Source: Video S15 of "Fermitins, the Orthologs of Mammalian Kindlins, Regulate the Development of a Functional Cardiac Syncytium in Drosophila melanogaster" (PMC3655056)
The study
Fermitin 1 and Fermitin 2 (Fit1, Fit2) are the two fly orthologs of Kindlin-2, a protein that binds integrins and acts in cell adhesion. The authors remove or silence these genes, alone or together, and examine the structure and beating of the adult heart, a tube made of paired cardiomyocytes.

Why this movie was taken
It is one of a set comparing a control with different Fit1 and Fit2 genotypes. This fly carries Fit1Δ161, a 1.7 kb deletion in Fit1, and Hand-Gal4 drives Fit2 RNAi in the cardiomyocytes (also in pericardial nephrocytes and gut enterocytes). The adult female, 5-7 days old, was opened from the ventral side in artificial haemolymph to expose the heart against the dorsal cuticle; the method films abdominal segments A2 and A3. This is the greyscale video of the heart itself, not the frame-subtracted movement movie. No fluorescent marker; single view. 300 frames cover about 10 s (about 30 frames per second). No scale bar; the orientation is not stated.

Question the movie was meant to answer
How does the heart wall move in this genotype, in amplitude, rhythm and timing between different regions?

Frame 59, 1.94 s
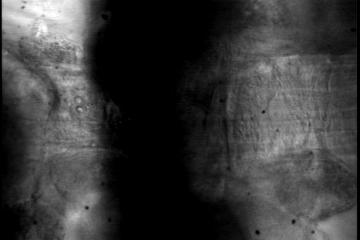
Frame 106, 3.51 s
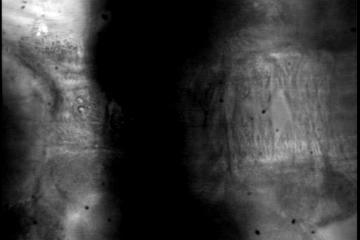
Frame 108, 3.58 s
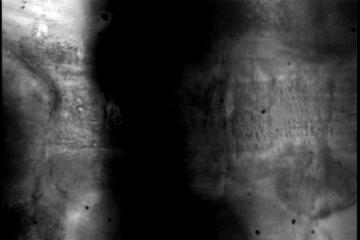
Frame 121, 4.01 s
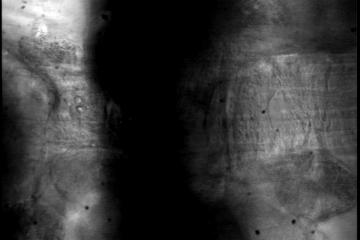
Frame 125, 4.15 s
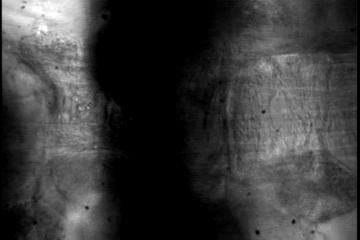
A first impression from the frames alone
The two regions may lead each other in turn: delays fall into two clusters, as if the beat reverses direction. The notes describe variable or failing conduction from the droplet side. Taking the logged times in the other direction gives a simpler pattern. Measured from peak narrowing of the better exposed wall to the next droplet-side onset, the delay is 0.06-0.13 s for seven beats (1.44, 1.81, 5.95, 6.39, 6.82, 7.48, 9.63 s) and 0.26-0.34 s for seven others, with nothing between. The five 'slow' droplet-to-wall delays (peak 0.24-0.34 s after droplet onset) all belong to the first group, where the droplet stretch contracts just after the wall. In the steady run at 5.95, 6.39 and 6.82 s, droplet onsets follow each peak by about 0.10 s (6.05, 6.49, 6.92 s). Two independent rhythms should not leave an empty gap. My inference is that coupling is two-way, with excitation arriving sometimes from the droplet side and sometimes from the opposite end. Adult fly hearts are known to reverse beat direction, so part of the apparent discoordination could be competing pacemakers rather than block alone. The sample is 15 beats, and onset times carry an error of one or two frames.

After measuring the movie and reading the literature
One heart stretch may be excited from either end
In one fly heart with weakened cell adhesion, one stretch bulged and was pulled away from its neighbour before squeezing in 9 of 15 beats but not in 4 others, suggesting it is excited from different ends; the two-cluster delay pattern that prompted the check does not show this by itself.

What cannot be tested here comes first: this is one fly filmed for 10 s at 30 frames per second, with no electrical or calcium signal and no second fly of the genotype.

The heart should contract as one tube. In this Fit1-deleted, Fit2-silenced heart the droplet stretch (L) beat 26 times and the better-exposed stretch (R) 15 times, while both regions beat one-to-one in three of three scorable comparison movies.

The first reader's delays are real: 7 of 14 fall at 0.01-0.11 s, 7 at 0.24-0.32 s, none between. As evidence of two-way coupling they are weak. Shuffled rhythms give such a gap in 6-9% of trials, and overall phase locking is absent (P = 0.59). Ten of 15 R beats start within three frames after L (P = 0.004), but equal numbers of these are of the two types below, so that does not show L-to-R conduction either.

Direction can be examined more directly. In 9 of 15 R beats the stretch first bulges and moves right, then narrows from the right in optical flow. In 4 there is no bulge and narrowing runs from the left. Two cannot be classed. Six isolated L beats pull R left by about 0.9 px without narrowing it; after removing that tug, all 9 beats of the first type still move right and none of the 4 does. Something beyond the right edge therefore probably contracts first in those 9 beats. Entry from the left in the other 4 is less secure: their leftward pull is largely L's tug, one starts only 0.2 frame after L, and two other tracking methods do not flip sign. The lower wall also disagrees in 7 of the 9.

The same signature scores 0 of 21 in the control and 0 of 14 in the Fit2-only heart, but 12 of 27 in a poorly tracked region of the Fit1-only heart, where the dips are wall relaxation. It is not fully specific.

Thus the reader's idea that R is excited from both ends is partly supported, but the clusters do not mark it: 6 right to 1 left in the short group, 3 to 3 in the long (P = 0.27). L is not advanced by late R beats (11.8 vs 11.0 frames, P = 0.65). A shared input to both ends is not excluded.

The source paper shows separated cardiomyocytes (Fig. 5) and lost synchrony (Fig. 6) in this genotype, and notes that hearts can contract both ways, without timing individual beats. Asynchronous waves are known in other fly models. This is a new case of a known kind; whether Fermitin loss causes it is untested.

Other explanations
1. Two rhythms of similar period make the clusters. For: R intervals of 13.3 and 12.7 run beside L cycles of 12.5-13.1, so neighbouring beats repeat one phase; gap P 0.06-0.09; phase vector P = 0.59. Against: 10/15 R onsets within 3 frames of L (P = 0.004) shows some link. About 0.6 as the account of the gap; compatible with both entry directions.

2. R beats trigger L 3-5 frames later. For: 6 of 7 short-delay beats are A; L cycles of 8.9, 7.4 and 11.3 frames. Against: the other three A cases have ordinary cycles (12.5, 13.1, 13.1), and five of the 11 cycles with no R onset are also short (8.4, 10.3, 7.7, 8.6, 8.0; the first ends as an A beat starts). About 0.12.

3. Shared input (nerve or pressure) starts both ends nearly together. For: 4 of 9 A beats (29.4, 106.5, 176.5, 242.1) follow L by 1.1-2.9 frames yet show the right-entry signature, and account for much of the P = 0.004 excess. Against: the other 5 A beats come 5.8-8.5 frames after L, and many L beats have no R beat. Not excluded; about 0.25, can coexist.

4. R always excited from the right, B being right entry with the bulge masked by L's simultaneous tug. For: two methods keep one slope sign; all B beats fall within 3 frames after L. Against: A beats at 106.5, 176.5 and 242.1 fall at the same lags and still show the bulge and pull. About 0.2.

5. R always excited from the L side. Against: 9/15 A beats. About 0.08.

6. Tracking artefact. Frame-difference traces do show false R bumps (25-30%), narrowing does not (at most 2%). About 0.08.

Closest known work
Nearest opened: PMC3655056 (source): same movie, lost synchrony, and a statement that hearts can contract both ways; it has no timing or direction per beat. PMC8623483 (review, opened, passages): myotonic dystrophy fly hearts show asynchronous propagation of contraction waves resembling conduction defects; different genes, and no changing entry side in the passages read. Not opened, abstracts only: PMC2944847 and PMC6121077 (mosquito hearts alternate direction periodically), PMC3713048 (a drug changes the anterograde share). Beat reversal in adult Drosophila is established knowledge. Left as new: apparent change of entry side from beat to beat (9 vs 4 of 15) beside an independently beating neighbour, in one Fermitin-depleted heart.

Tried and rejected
Frame-difference and rest-distance onsets for R: contaminated by L's tug, replaced by wall narrowing. Cluster gap as a test of coupling: P = 0.06-0.09. Overall phase locking: P = 0.59. R-to-L phase advance: P = 0.65. Cluster versus direction: P = 0.27. One-dimensional strip tracking and block matching: no sign flip between A and B. Direction within L: differences of 0-0.5 frame, not interpreted. S11 direction: unresolved. S7 narrowing: not trackable. Several searches returned mostly unrelated papers, so absence from print is weakly tested.

